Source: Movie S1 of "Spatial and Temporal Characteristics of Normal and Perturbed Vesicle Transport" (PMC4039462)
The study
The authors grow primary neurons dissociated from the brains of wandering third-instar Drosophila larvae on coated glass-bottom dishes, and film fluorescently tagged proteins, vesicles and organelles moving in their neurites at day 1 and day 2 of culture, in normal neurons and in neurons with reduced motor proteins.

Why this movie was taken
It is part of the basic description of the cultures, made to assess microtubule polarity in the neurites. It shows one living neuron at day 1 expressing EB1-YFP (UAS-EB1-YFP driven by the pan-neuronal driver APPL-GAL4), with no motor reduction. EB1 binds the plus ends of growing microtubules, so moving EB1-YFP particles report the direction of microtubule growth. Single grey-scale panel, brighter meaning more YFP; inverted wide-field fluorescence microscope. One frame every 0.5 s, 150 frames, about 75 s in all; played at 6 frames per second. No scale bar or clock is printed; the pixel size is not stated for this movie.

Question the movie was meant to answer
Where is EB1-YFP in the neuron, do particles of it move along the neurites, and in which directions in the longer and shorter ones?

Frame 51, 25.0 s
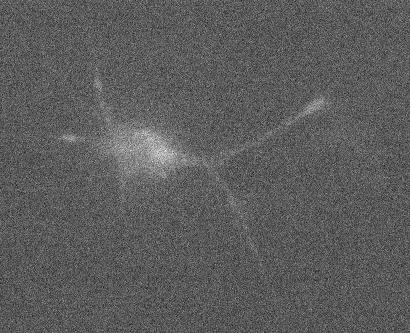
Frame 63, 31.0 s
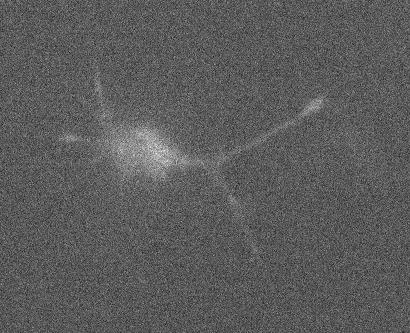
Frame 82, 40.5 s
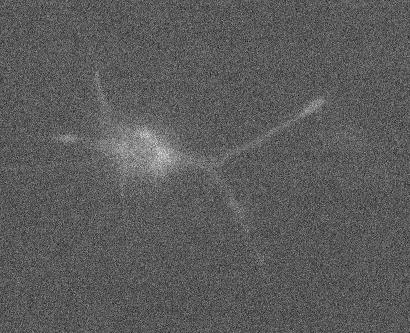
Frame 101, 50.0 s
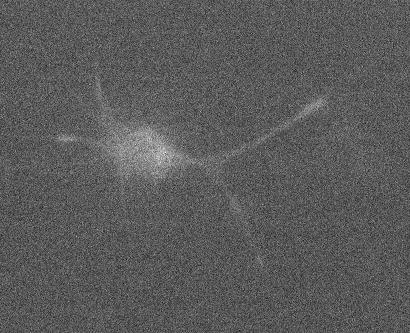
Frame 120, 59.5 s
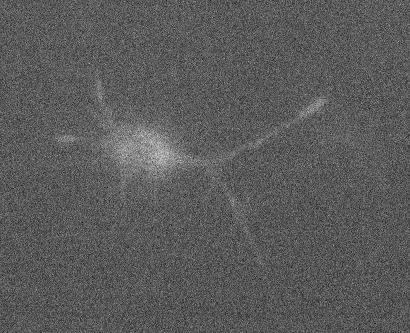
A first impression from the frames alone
One EB1-YFP pool divides, spreads toward and away from the soma, then regathers at nearly constant total signal. Seen: a compact, stationary focus edges toward the soma from about 26 s. By 35-38 s it is an inner and an outer part with a dimmer middle, it is a long even streak at 42-44 s, and it is one focus again from about 55 s. Total signal in the neurite changes little. Established: EB1 comets move one way and disappear when growth stops; they do not return. Inference: conservation plus reversal suggests a packet of cytoplasm, or a bundle carrying EB1, being stretched and released, for example by local actomyosin or by opposed sliding of antiparallel microtubules. If so, bidirectional EB1-YFP signal in a short neurite of such cultures could be scored as mixed microtubule polarity when it is really bulk movement. Opposed plus-end growth remains possible.

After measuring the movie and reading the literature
A glowing pool splits and regathers in neurite
In one short process of one cultured fly neuron, a pool of a microtubule-tip protein split into two parts and regathered with little loss of signal, and the paper's own figure draws "EB1 tracks" along these parts, although what moved was not tested.

The first reader's event is real: one event, in 1 of 4 neurites with a trackable focus in Movie S1, and not clearly seen again in the one other EB1 movie. The tests that would show its cause (a soluble volume marker, marked tubulin, motor or myosin inhibition) cannot be run here. What moved, and what moved it, is untested.

What is seen. One EB1-YFP focus in the upper short neurite holds still for about 25 s, creeps toward the soma and divides at about 35 s. One part moves 10-12 px toward the soma; the other lies further out. The gap fills into a streak from about 46 s, and a compact focus returns from about 67 s, about 8 px nearer the soma than at first. While the middle loses 37% of its signal both flanks gain, and middle and flanks mirror each other in time (r = -0.95). Drift, bending and duplicated frames do not explain it.

What counts against a neat story. The total is 98% or 94% of its earlier value during the split, depending on the window; unsplit foci decline as much. So the claim is "no extra loss", not exact conservation. The middle narrows slightly when emptied, but neither part clearly widens. Outward motion is barely resolved. A simple dip score is nearly as high at two sites in Movie S2. The comet search was negative but would miss dim comets.

EB1 comets form at growing ends and vanish when growth stops (established); emptying and refilling in step with the flanks is not expected of them. I favour redistribution of one body at about 60%, with opposed growth (20%) and two separate labelled bodies (15%) still open. The somaward speed, perhaps 0.3-0.4 µm/s, helps little because the pixel size is uncertain.

The useful part lies in the paper. Fig. S2B uses this same neurite as its day-1 dendrite example, and its tracker drew lines along the pool, the somaward part, the outer part and the regathered pool. The legend presents the tracks as bidirectional EB1. That is seen. Whether those lines entered the ten-cell counts, or changed them, is not. Mixed polarity at day 1 has independent support (PMC4739764), so the paper's conclusion may well stand.

The nearest published work is the source figure itself; slower, mostly one-way bulk flow in neurites is known (PMC9635824, PMC3823856). What is left as new is the exchange measured between the parts, in one event.

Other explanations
1. Opposed plus-end growth (the paper's reading), about 20%. For: mixed polarity is established at day 1 in Drosophila neurites (PMC4739764); parts separate in both directions. Against: source empties and refills in step with the flanks. The comet search found nothing (7.75; 95% noise limit 8.16), but recovered only 15-20% of injected 5-8-grey comets, 55% at 12 and 95% at 16, so dim comets are NOT excluded.
2. Sliding or pulling of an EB1-decorated bundle: one mechanism within the 60%, not separable from cytoplasm flow. No tubulin mark.
3. Two labelled bodies (organelles or bundle loops) separating and overlapping, about 15%. For: two compact parts at 36-42 s. Against: they merge into a streak before regathering.
4. Focus, bending, drift, splice or display scaling, under 5%. Against: flank gains mirror the loss, steady axis, no soma step.

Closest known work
Nearest opened: PMC4039462 (source), which plots this very event and draws tracks on it. New: only the measurement that the parts exchange signal (r = -0.95) and the reading as one redistributing body.
PMC4739764 (opened, passages): EB1-GFP in cultured Drosophila neurons, mixed polarity in day 1. Same system; supports the main rival.
PMC9635824 (opened, passages): microtubule array flows somaward in minor neurites of developing vertebrate neurons, 0.53 µm/min. Same idea of bulk motion in short neurites; slower, mostly one-way.
PMC3823856 (opened, passages): bulk forward translocation of the cytoskeleton in Drosophila axons; µm per hour.
PMC4805541 (opened, passages): actin waves widen neurites and add EB1 puncta; outward, over minutes.
PMC5741660, PMC9635826: abstracts only.
No paper describing a seconds-scale split and regathering of an EB1 pool was found in title/abstract searches, which cannot exclude one.

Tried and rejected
Splice or dropped time at 35 s: rejected, change-points differ (upper 35 s, branch 38.5 s, left 20.5 s and smaller later ones) and the soma and background have no step there. Coupling between neurites: undecided. Narrow-strip artefact: rejected by widening to ±7 px. Comet search: negative but insensitive to dim comets. Exact conservation: not upheld across windows; only "no more loss than reference foci". Dip-and-return score as a unique signature: not upheld, two Movie S2 sites score nearly as high.

